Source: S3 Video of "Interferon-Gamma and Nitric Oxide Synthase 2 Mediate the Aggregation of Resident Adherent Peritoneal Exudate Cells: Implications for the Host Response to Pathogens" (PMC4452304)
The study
The authors culture resident adherent peritoneal exudate cells (APECs, about 80% macrophages, with a minor B220-positive population) from C57BL/6 wild-type mice and from Nos2-/- mice, which lack the enzyme Nos2. They test how interferon-gamma and Nos2-derived nitric oxide affect the cells' movement, shape, contacts and response to Salmonella.

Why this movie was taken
It is one of a set of live recordings used to track single cells by hand and measure their velocity. This one shows Nos2-/- APECs with no treatment; companion movies show wild-type cells, interferon-gamma-treated cells and cells given cytoskeletal drugs. Single panel, transmitted light, no fluorescent marker, 40X objective, 37°C and 5% CO2. Images every 5 min, from 18 to 24 h of incubation, played at 9 frames per second. The file repeats frames, and its distinct frame count (about 138) exceeds the roughly 73 expected, so exact time per file frame is unsure. A scale bar in µm is at bottom right; its end value looks like 75 but is hard to read.

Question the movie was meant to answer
How much do untreated Nos2-/- APECs move, and what shapes do they have, over this period?

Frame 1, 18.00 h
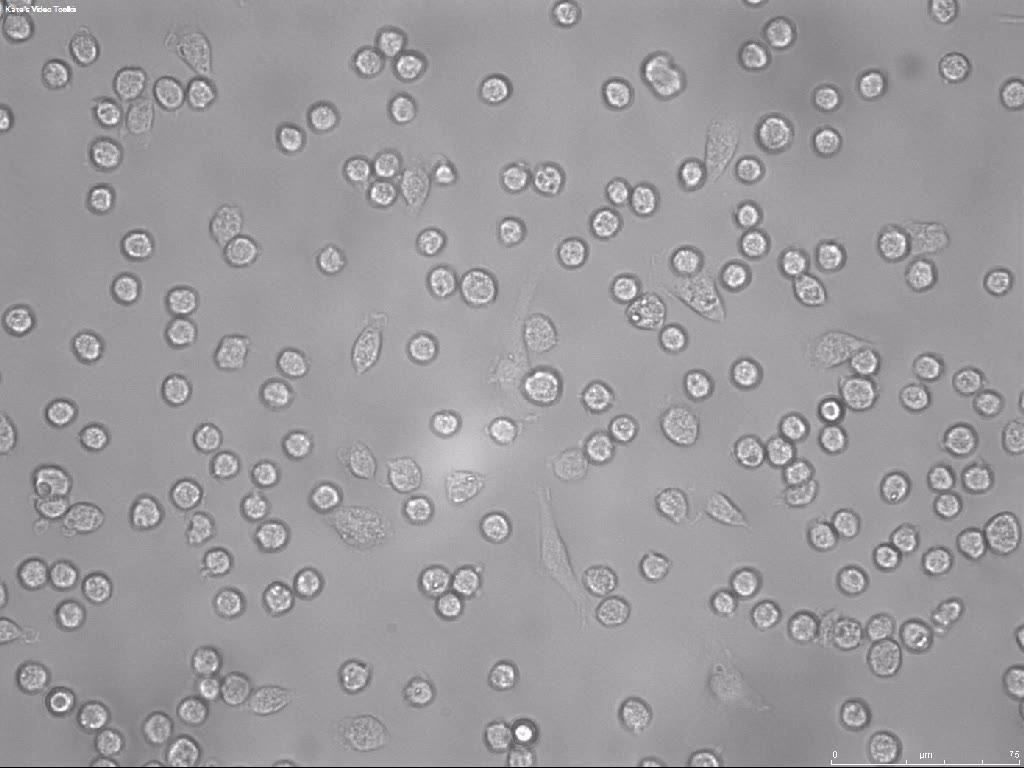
These are resident peritoneal cells from a mouse lacking Nos2, mostly macrophages with a few B220-positive cells, probably B cells, that cannot be identified without a marker. Macrophages generally spread and crawl by polymerising actin at the front, gripping the substrate through adhesions and pulling up the rear with myosin. Nos2 makes nitric oxide from arginine and is normally induced strongly by interferon-gamma or microbial signals. Untreated Nos2-/- cells therefore provide a baseline for movement and shape without that enzyme, to be compared with wild-type and stimulated cells.

At 18 h most cells are compact and round, with the bright body and dark rim of thick cells that have barely spread. A minority have flattened: their granular cytoplasm is low in contrast because it is thin, and several are spindle- or teardrop-shaped with drawn-out ends, suggesting polarised adhesion and contraction. The population is thus already mixed, perhaps reflecting different cell types, activation or adhesion strength. Many cells stand alone, while others touch in pairs, short chains or small clusters. One round cell near the centre contains conspicuous vacuole-like inclusions, possibly from earlier uptake. Elongation hints at migration, but only later frames can show whether these cells travel.

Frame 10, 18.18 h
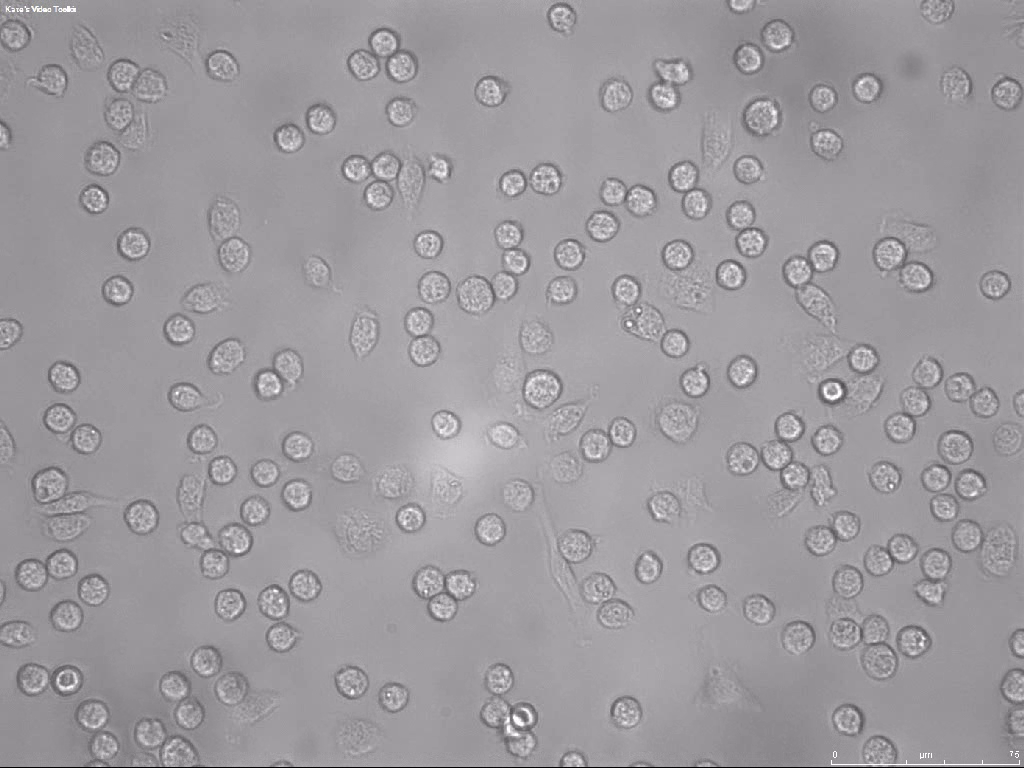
The Nos2-/- cells are remodelling their shape more than they are travelling, and only a subset takes part. Most round cells keep their places and neighbours. Others flatten or polarise: beside a vacuolated cell at the left edge, a compact cell thins and sends out a long process, and an irregular cell nearby stretches into a strip. Actin-driven protrusion against new adhesions probably does this.

The changes also reverse. One spindle cell trails a thin tail, then becomes rounder without it, consistent with rear release and myosin contraction, while a formerly round cell acquires a tail. A touching pair partly separates as one member elongates and moves off. By contrast, the long central spindle stays in place, so elongation alone does not mean migration.

Several round cells appear beside others near the centre between recordings; they may be loosely attached and carried by fluid rather than crawling. A large bilobed cell now reads as two touching cells, through either division or separation of an overlapping pair.

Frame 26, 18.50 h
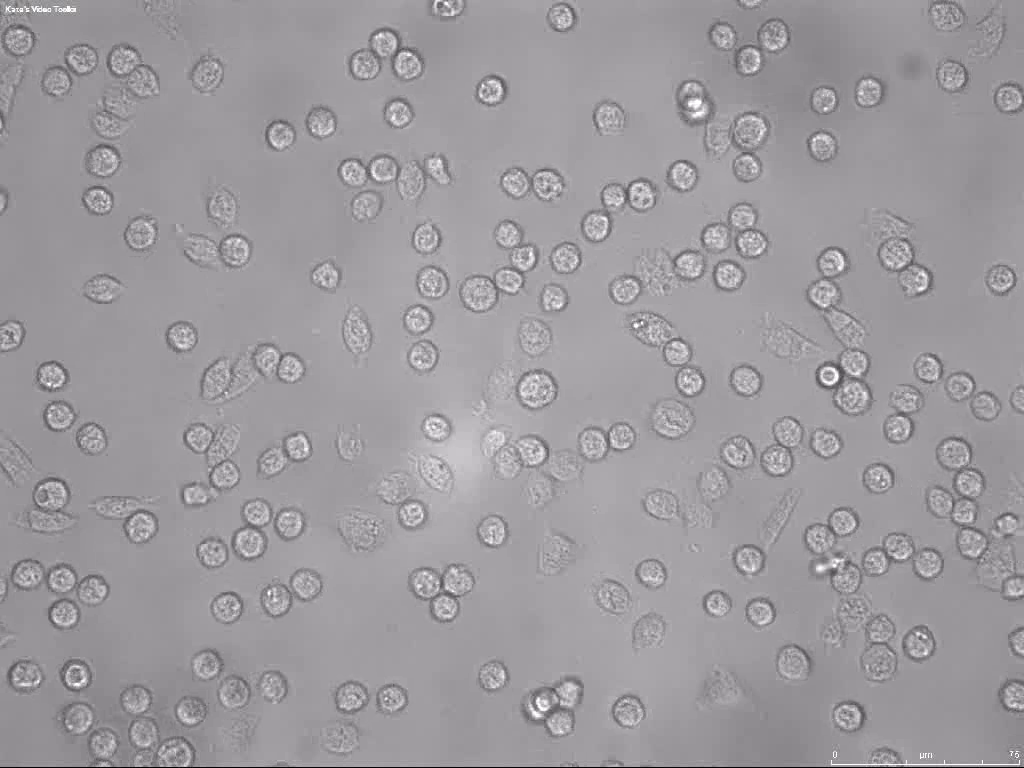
The Nos2-/- cells keep switching between anchored, spread forms and contracted ones, and a few convert these changes into short moves. The long central spindle, stable until now, thins and then shortens to roughly half its length within one recorded step, becoming a small cell pointed at both ends. So abrupt a change suggests sudden loss of a distant adhesion, then recoil, probably aided by myosin. The round cell touching it had already flattened a few steps earlier, and it is this neighbour that remains as a broad, flat polygon; the contracted spindle probably becomes a small flat cell just above it. A flattened cell beside the small refractile one rounds up more gradually, regaining a dark rim.

Nearby, a thin triangular cell extends a narrow process and its body shifts the same way by about one cell width, as in protrusion-led crawling. Above it, a teardrop cell stretches between two round neighbours while keeping both contacts.

Being round does not mean being fixed: one round cell leaves its partner and moves stepwise to join another pair. This could be weakly adherent crawling or passive drift, though its neighbours stay nearly still. Most round cells and several trios hardly move.

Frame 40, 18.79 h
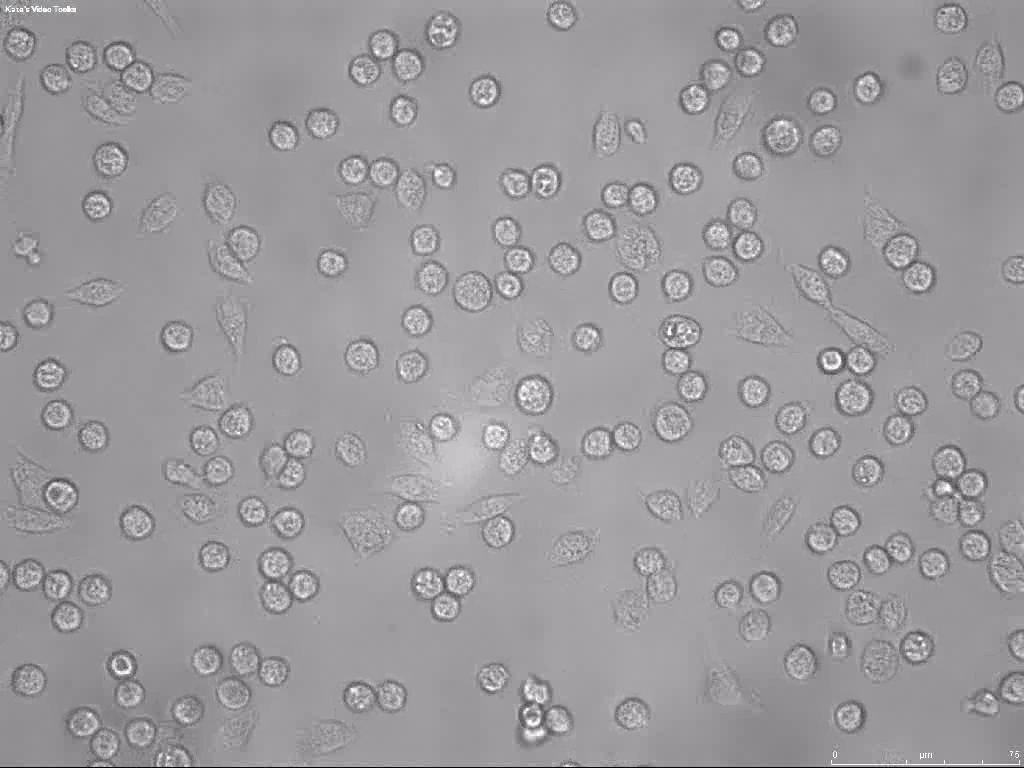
The Nos2-/- cells still trade between rounded and polarised forms, and the exchange now clearly runs both ways. A round cell touching the end of a spindle draws out a thin process and within a few recordings becomes a spindle itself, keeping that contact, as expected if actin-driven protrusion meets new adhesion. Meanwhile, a tapered cell with bright vacuole-like inclusions retracts its ends and regains a dark rim, probably by releasing adhesions and contracting, while staying on its round neighbour.

Some polarised cells also gain ground. One leaves the left-hand cluster by about one and a half cell widths as a spindle, and the cluster loosens. Another lengthens while the gap to its large round neighbour opens. A round cell moves stepwise past the edge of a spread cell, covering more than its own diameter while its neighbours shift little, which favours crawling over bulk flow.

A much faster kind of cell also appears. A small, thin, crescent-shaped cell near the top moves about three macrophage widths in a single recorded step and becomes a compact oval beside a tapered cell. Its size and speed suggest a minor leukocyte, perhaps a lymphocyte, rather than a macrophage. Most compact cells barely move.

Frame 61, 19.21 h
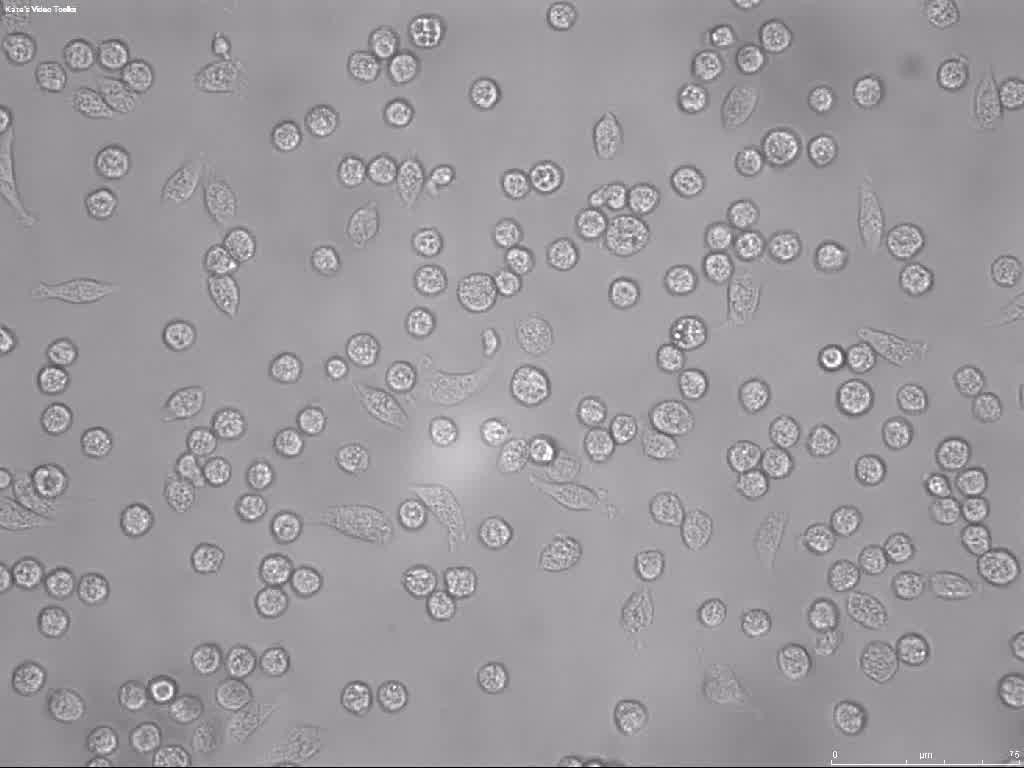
The Nos2-/- cells are still switching between adhesion and release, and one contact breaks as part of that cycle. The two end-to-end spindles near the refractile cell come apart within one recorded step: one apparently recoils toward its far tail and becomes a compact, dark-rimmed cell, while its partner stays elongated. This fits sudden loss of adhesion under myosin tension. Two large spread cells also round up, whereas one beside a large round cell flattens into a broad crescent, probably through actin-driven protrusion. A broad polygonal cell narrows, grows a tail and ends about one cell width away. A triangular cell on the left becomes oval and moves somewhat less than that, mostly early.

The fast, small cells are active throughout. One, changing shape at each step, apparently travels from the left edge to left of centre, about ten macrophage widths in seven recordings, pausing beside round cells on the way. Another slips around a round pair, turns back to a tapered cell and returns to the pair. Such a reversal among nearly still neighbours favours amoeboid crawling over drift. By contrast, a bright cluster leaves at the lower edge, probably drifting loose. Most compact cells stay put.

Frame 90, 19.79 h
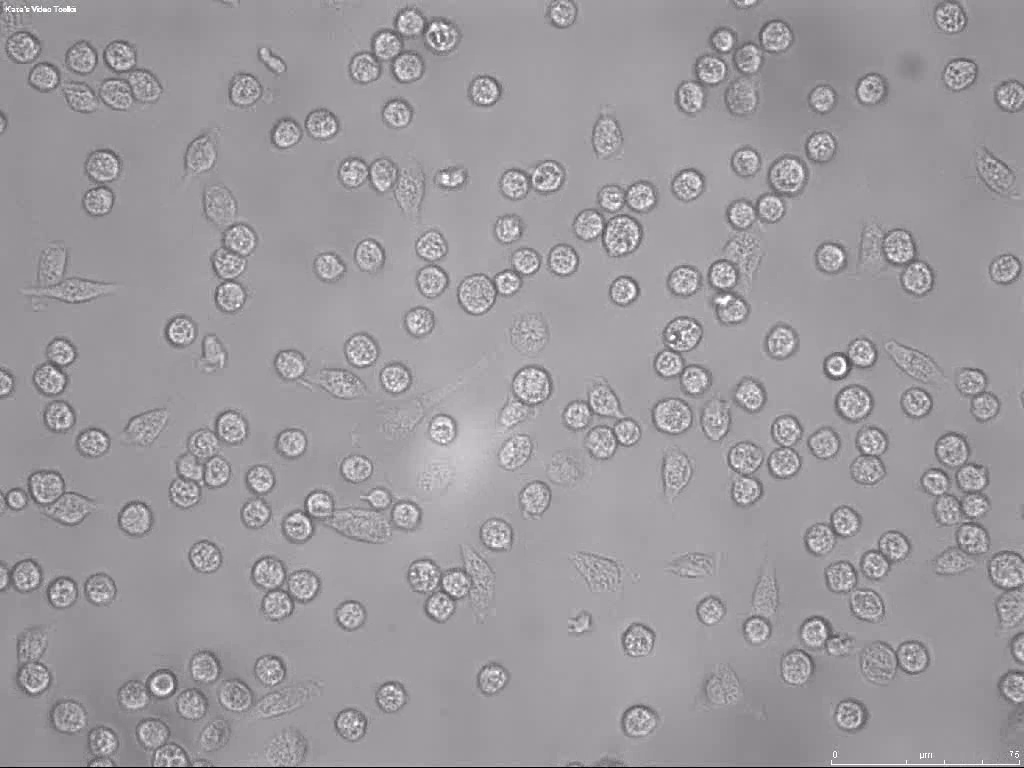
Polarised Nos2-/- cells now turn protrusion into real displacement, including one that threads between its neighbours. A flattened cell under the large oval cell slips around it, stretches into a spindle and wedges into a trio as a teardrop, more than two cell widths away. It advances step by step while the large cell stays put, which favours active crawling. A touching pair below also separates: both members flatten, and one migrates a few cell widths to a place beside the large cell.

The chain of round cells opens just as a small, fast cell reaches it. This cell leaves a large round cell, covers about three widths in one recorded step and squeezes between chain members; within three recordings a spread cell has moved up as a wedge and two round cells lie on its other side. The small cell may have pushed in, or the members may have been only loosely attached. A second small cell crosses about seven widths on the left, past nearly still neighbours.

Shape change without travel continues. The cell with bright inclusions becomes pointed and then rounds up in place, while the crescent cell thins into a long strip, probably anchored at distant adhesions. Most compact cells barely move, so the travel still belongs to a minority.

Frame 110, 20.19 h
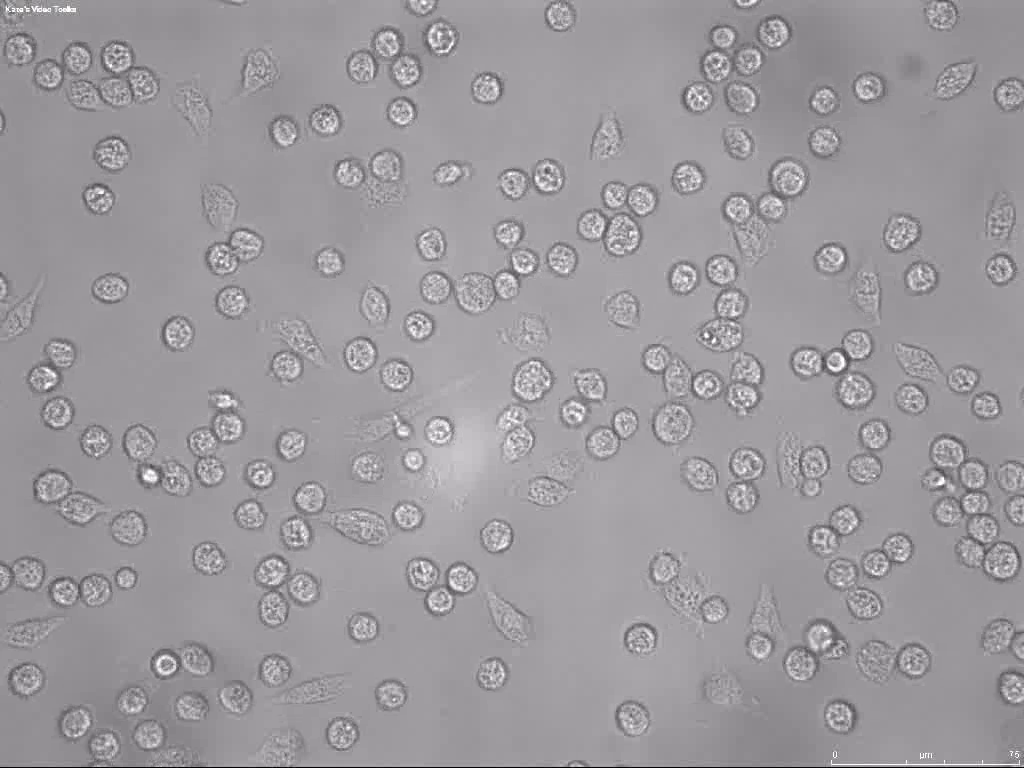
The Nos2-/- culture keeps showing two kinds of active movement side by side: slow crawling by spread cells and much faster travel by small, irregular cells. One small cell leaves a round neighbour by the cell with bright inclusions, passes the refractile cell and reaches a round cell below, several cell widths away. Another apparently crosses much of the left half. Their changing shapes and differing directions, amid nearly still neighbours, favour amoeboid migration with weak adhesion over drift. They are probably lymphocytes or other minor leukocytes, so including them could raise the measured velocity.

Among larger cells, a broad polygonal cell advances stepwise by about three cell widths and contacts a spindle that contracts into a round cell. The spindle beside the large round cell first shortens, then wedges between two round cells and separates them. A round cell flattens within one step, while the crossed pair on the left separates as one member rounds up, presumably releasing adhesion. Most compact cells remain near their original places.

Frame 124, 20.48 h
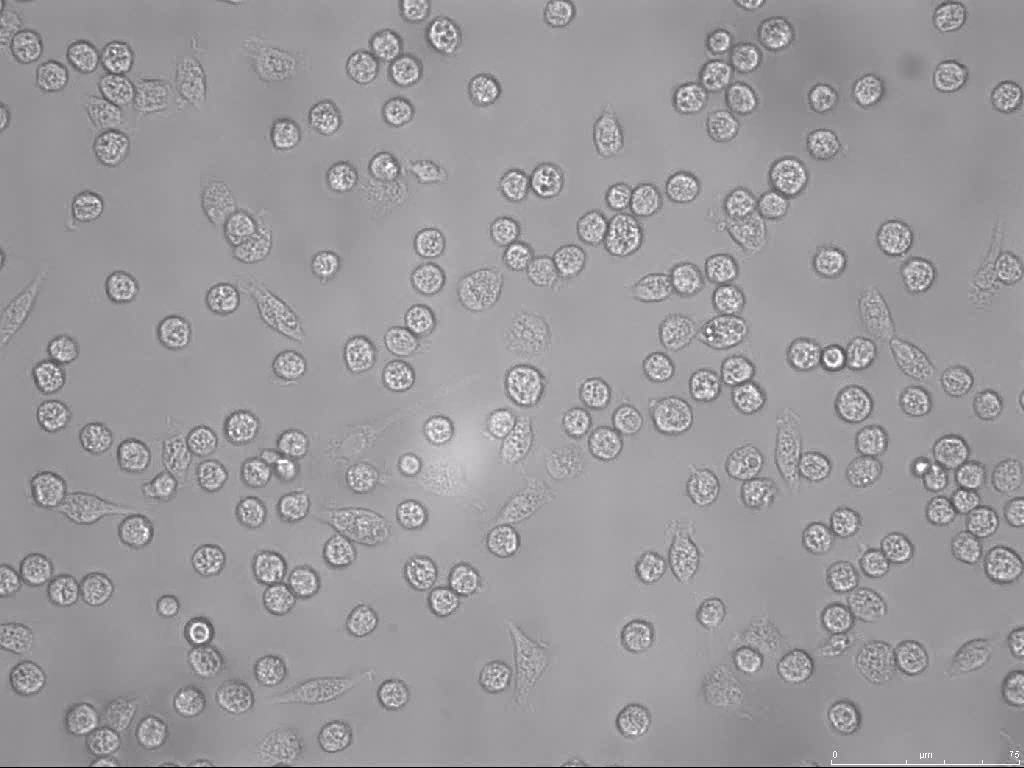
The Nos2-/- cells' migration is largely local, bringing cells into new contact rather than dispersing them. Below the central cells, a spread cell lengthens, advances about a cell width and touches a round neighbour. A polygonal cell near the cell with bright inclusions becomes a teardrop against another. Two spindles on the right meet tip to tip early and keep that contact, probably by extending actin-rich processes along the substrate.

Contact and polarity can both be lost: the large cell in the central chain flattens and loses both flanking neighbours, while the upper-right spindle rounds up in place. A spindle further left moves beside a round cell as it shortens, so contraction can accompany travel, presumably through rear release.

The fast small cells now look intermittent. One threads into a cluster of round cells and then lingers among them, changing shape; another pauses against a single round cell. Transient adhesion to these neighbours may slow them. Most compact cells barely move.

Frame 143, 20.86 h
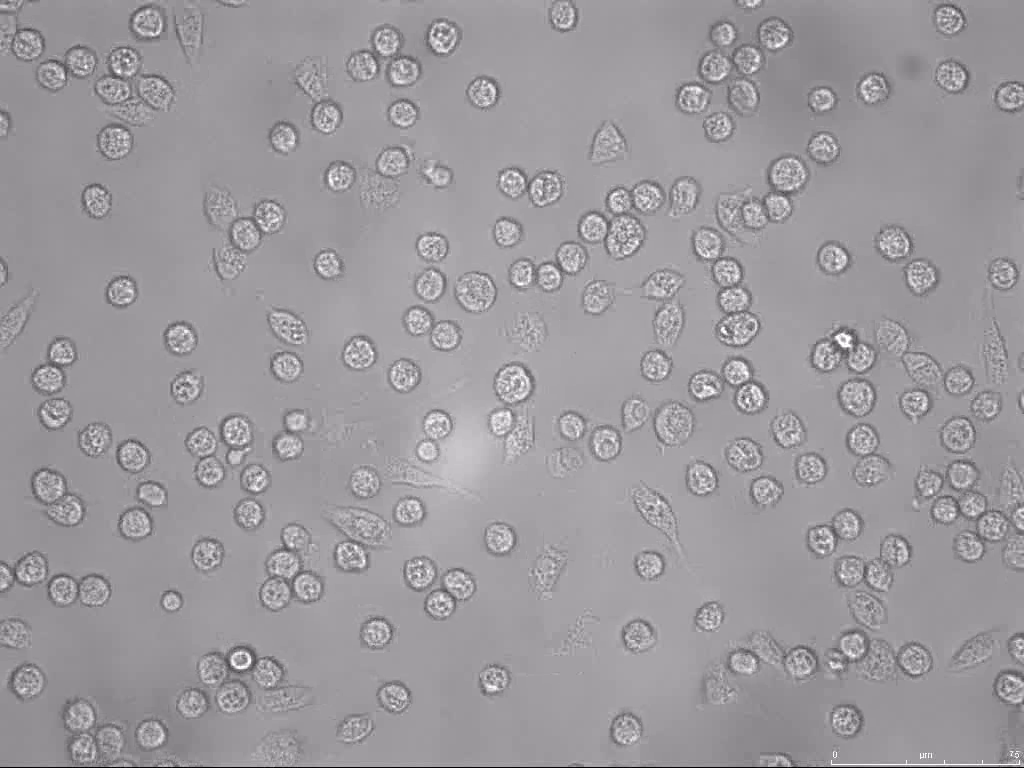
The Nos2-/- cells now show a near-complete cycle of release, crawling and settling. Near the centre, a compact cell leaves its cluster, narrows into a spindle, apparently crosses about three cell widths, then shortens and broadens beside new neighbours. Adhesion and polarity are thus probably regulated states rather than fixed traits of separate cells.

Contacts prove temporary. The spread cell that had reached a round neighbour below centre slides past it, and the triangular cell further down flattens and crawls away from its round companion. To the right, a teardrop cell advances about a cell width while its tail stretches behind, suggesting that rear adhesions release late. The tip-to-tip spindles instead shorten toward each other without separating, so that contact seems to hold under contraction.

Other polarised cells round up without travelling: the tall right-hand spindle does so gradually, and the tailed cell at far left also retracts. The small irregular cells still linger among round neighbours. Most compact cells barely move.

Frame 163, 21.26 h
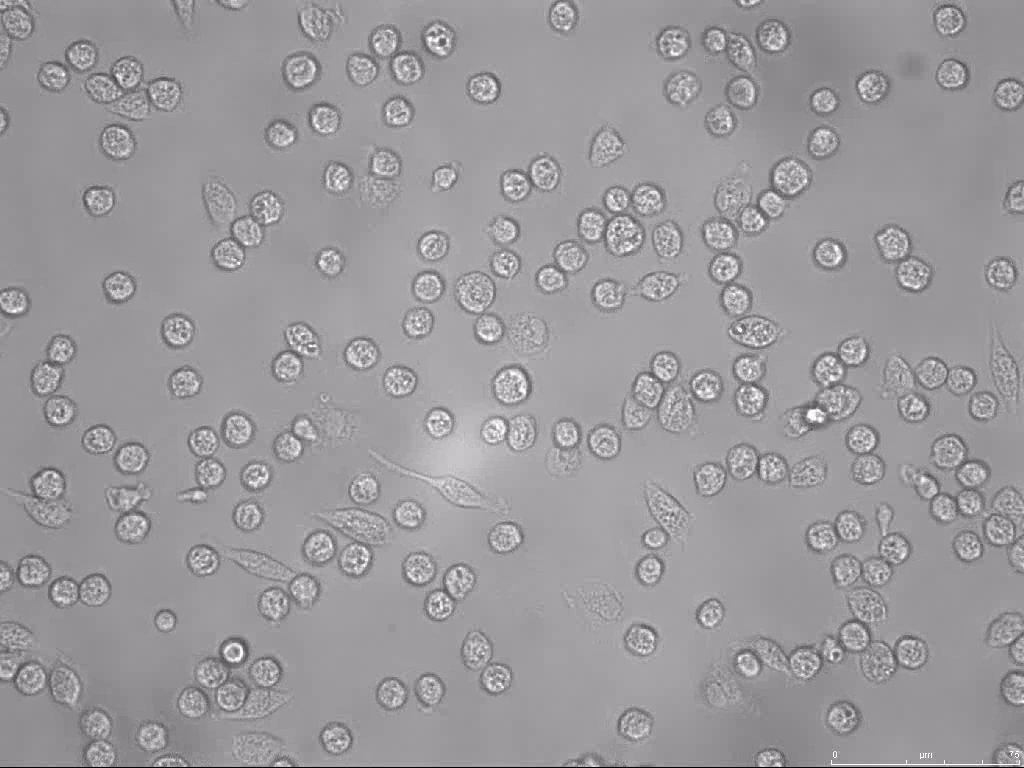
The Nos2-/- culture again combines release-and-settle crawling with one much longer trip. A small round cell leaves a round neighbour near the centre, covers roughly seven macrophage widths in successive steps and stops by the tailed spindle below centre. Neighbours hardly shift, so it is probably a weakly adherent leukocyte crawling; because it stays round, rolling cannot be excluded.

Among larger cells, the lower member of the tip-touching pair lets go early, moves about two cell widths past a round neighbour, then contracts within a cluster. A flat cell lower down advances about three widths, rounding as it goes, and settles as a teardrop by another cell. The thin central cell thickens as its body moves forward, leaving a long tail, presumably still anchored.

The refractile body shifts about two cell widths and now sits between two spread cells. They may be carrying a dying cell or debris, but engulfment is not visible. Most compact cells barely move.

